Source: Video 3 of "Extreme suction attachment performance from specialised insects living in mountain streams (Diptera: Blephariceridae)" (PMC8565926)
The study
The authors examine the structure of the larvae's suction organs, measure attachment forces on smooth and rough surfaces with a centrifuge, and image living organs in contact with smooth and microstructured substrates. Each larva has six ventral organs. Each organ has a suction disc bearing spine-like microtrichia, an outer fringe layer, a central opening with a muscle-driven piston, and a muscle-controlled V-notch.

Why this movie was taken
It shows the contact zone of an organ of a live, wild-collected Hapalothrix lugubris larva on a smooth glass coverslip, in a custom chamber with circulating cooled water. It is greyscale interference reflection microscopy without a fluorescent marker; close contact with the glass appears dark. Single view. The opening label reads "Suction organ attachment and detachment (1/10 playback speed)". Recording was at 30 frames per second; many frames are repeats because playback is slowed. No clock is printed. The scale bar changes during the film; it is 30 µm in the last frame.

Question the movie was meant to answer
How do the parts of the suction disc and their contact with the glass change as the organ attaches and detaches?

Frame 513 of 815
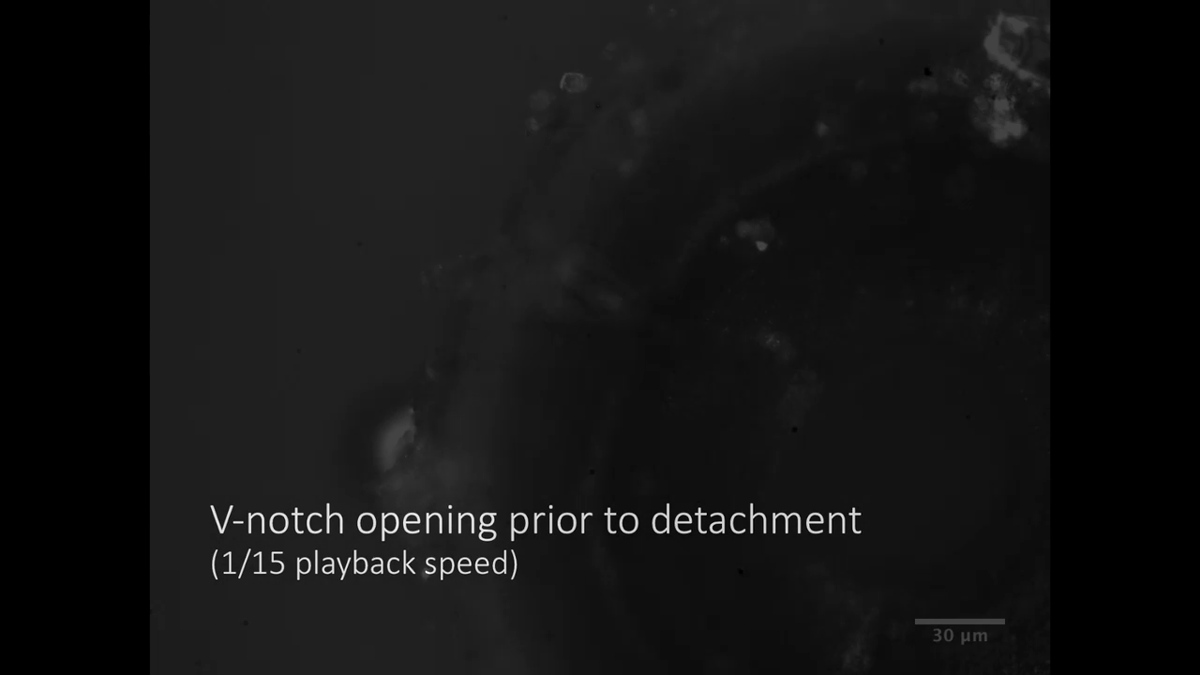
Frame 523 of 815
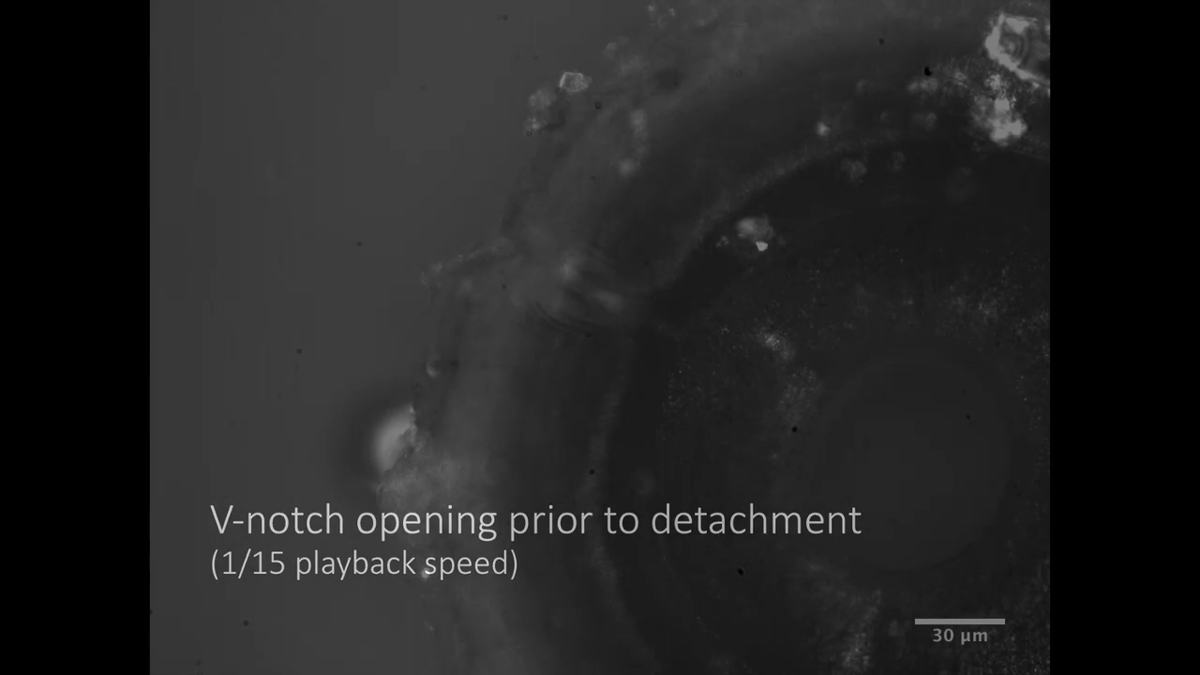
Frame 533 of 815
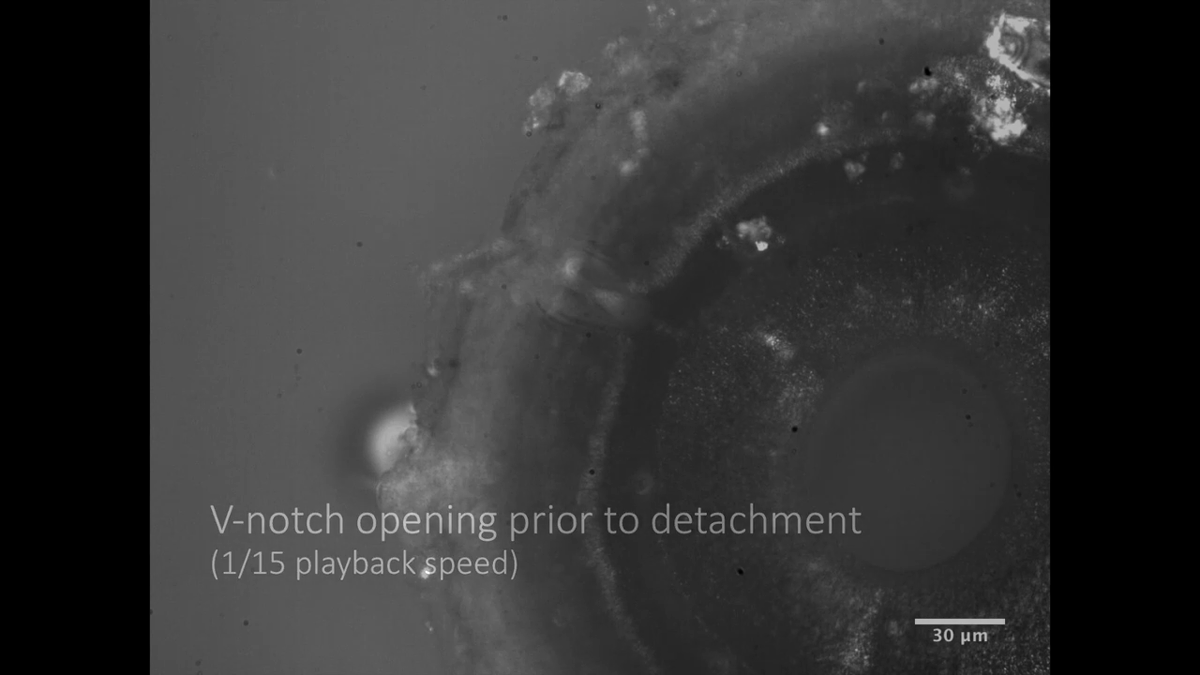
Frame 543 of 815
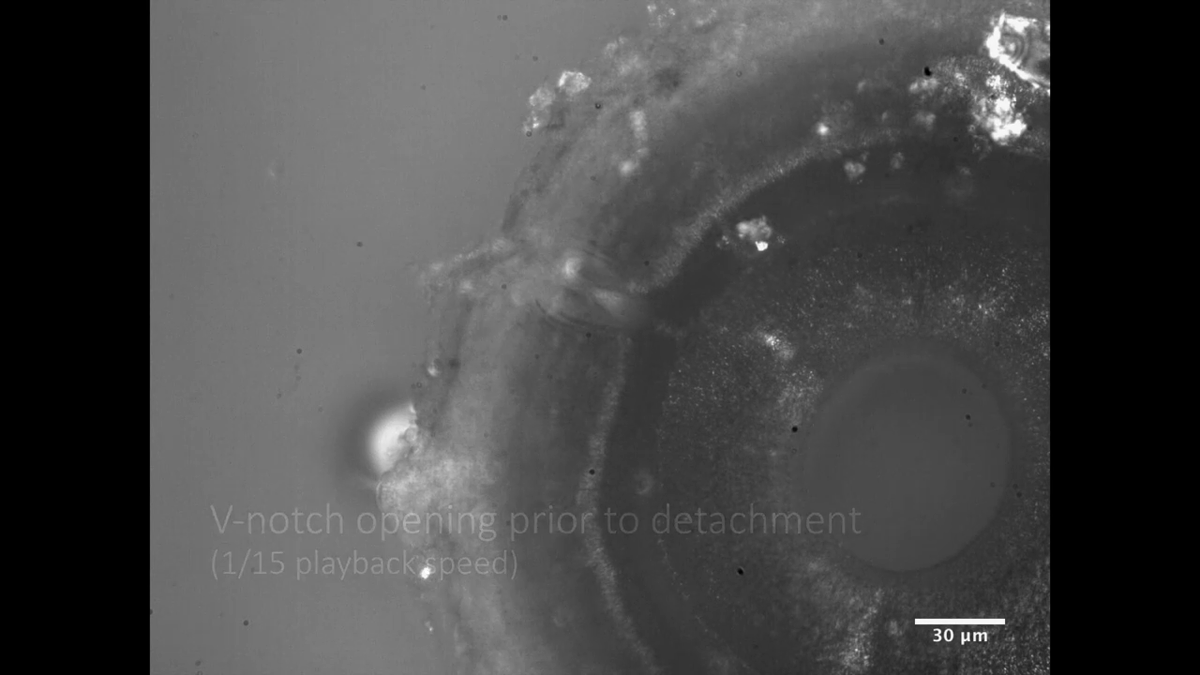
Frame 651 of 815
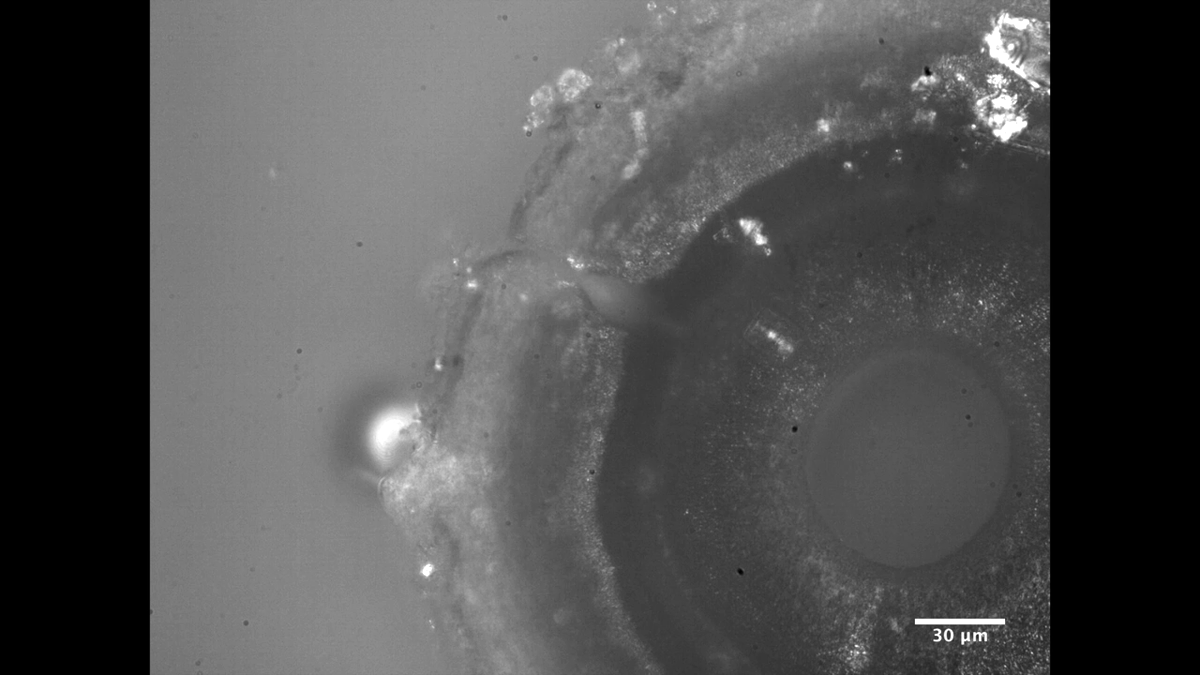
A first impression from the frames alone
The margin loosens from inside to outside before the V-notch opens across it. Seen: the grainy rim widens gradually, mostly outward, from about 8 to nearly 20 µm on one side of the notch. Only a small wedge is open at the notch's inner end during this time, and the fringe barely moves. The notch crosses the margin only afterwards. The rim also broadens shortly before the first release (frames 146-169), and this reverses on reattachment. Inference: the inner edge of the contact zone may retreat outward first, through reduced piston suction or muscle unloading of the disc. The notch would then be the last step of release and not its trigger. A small focus or tilt change could contribute.

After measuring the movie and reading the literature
Sucker centre creeps before its margin lets go
In both filmed releases of this insect's sucker, its middle crept forward by one to several micrometres while the notch-side edge barely moved on the glass, and the inner border of the contact ring broadened outward, before the release notch broke through the edge.

Net-winged midge larvae walk on suction organs that must hold in a torrent and yet let go quickly. The paper says that a muscle-driven notch in the disc opens immediately before release. Does something else give way first? The movie holds two detachments and one re-attachment, with no reading of pressure, muscle or height. Cause therefore cannot be tested.

The interval in question is about nine camera images, roughly 0.3 s. The first reader's observation holds. The grainy inner rim on one flank of the notch widens from about 5 to 12-18 µm, mostly outward; the other flank follows later. A brightness measure gives smaller changes, about 7 to 11 µm, and is flat in one sector where grain rises. Far angles change little, with one exception at 170-178 degrees. The margin is crossed later, within one 33 ms interval.

A second change was not in the reader's note. In both detachments the disc interior creeps before the crossing: 0.7-1.3 µm in the second sequence, 2.4 and then 5-7 µm in the first. The right and notch-side fringe moves much less, and glass specks stay put. One interior patch in the first sequence hardly moves, and its top and trailing fringe shift 1-2 µm, so the whole margin is not fixed.

Rim broadening before the crossing is also seen in both. In the first sequence its early part coincides with defocus of debris on the glass; the focus-clean part rests mainly on one image, with 6 of 9 sectors widening. One notch flank there does not widen. After landing the notch is shut while 7 of 9 sectors are still broad, and most then narrow. A broad rim therefore does not require an open notch.

The interpretation is only partly supported. The notch wedge is open from the first image, and its tip advances from 116 to 120 µm in step with the rim. In the first sequence the notch axis changes in the same image as the strongest rim change. The order is unresolved, and 'last step, not trigger' goes too far. Granules around the opening stay constant until 635, against early disc-wide suction loss there. I favour a prepared release, with the interior shifted and partly unloaded while the notch-side margin holds. That grainy means looser contact is inference.

The source paper is the nearest work opened; it reports the notch and piston but not this precursor. Dye entry at the nick and artificial cup buckling are further away. Kang et al. 2019 and Frutiger 2002 are unread. This is a modest lead; faster, height-calibrated recording of many releases would decide it.

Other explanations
1. NOTCH-DRIVEN PEEL: muscles part the notch lips and this peels the neighbouring rim. For: tip and rim advance together; widening is strongest near the notch in the second sequence; the notch axis changes at 175 in the first. Against: first-sequence rim widens far from the notch (240-335 deg against a notch at ~48 deg) while one flank does not widen; broad rim with a shut notch. Probability 0.25; may act together with the leading explanation.

2. PISTON LOWERED, SUCTION FALLING EVERYWHERE FIRST (reader's inference). For: wide rim in the just-landed state; widening over a large arc in the first sequence. Against: second-sequence granules and most far angles unchanged through 635. Interior creep alone does not need it. Probability 0.1.

3. FOCUS OR TILT. For: glass debris blurs during 107-155; small organ tilt cannot be excluded. Against: focus measures flat in the second sequence and over 155-175 in the first; glass specks stay within 0.4 µm while the interior moves 5-7 µm. Probability 0.07 as sole cause.

4. REPEATED FRAMES, FADE-IN OR COMPRESSION. Repeats removed; two fade-in images used only for tip values. Probability 0.03.

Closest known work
Nearest opened: PMC8565926 (source). Same organ; reports notch opening before release and the piston's effect on contact. Left as new: interior creep against a held notch-side margin and the inside-out rim change before crossing, in 2 detachments.

PMC7286893 (Liu et al. 2020, Blepharicera; opened): dye enters through the nick when the sucker is about to detach. Same role for the notch; no contact-zone sequence.

PMC8942358 (artificial microcup; opened): lip slides inward and may buckle before suction collapses. Also a margin change before release, but passive, under pulling, without a notch.

Not opened, and important: Kang et al. 2019 (Liponeura, active V-notch detachment) and Frutiger 2002, which the source says show closely similar attachment-detachment behaviour. Not found in the searches; they may already describe this.

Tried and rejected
Camera dust as focus control: not in the specimen plane. Template tracking of fringe debris drifted once the fringe lifted. Wedge-tip values of 127 µm at 649/665 hit the search limit and were dropped. Automatic band widths beside the opened notch, or at near-zero contrast, were not used. Debris inflates the grain count at 230-235 deg. Fade-in images were unusable for rim width. A uniform ring-wide retreat was rejected, and so was a strict 'near the notch only' pattern, because the first sequence and the 170-178 and 241-248 deg sectors of the second contradict it. Failed patch matches at 175/185 (low correlation) were not used.

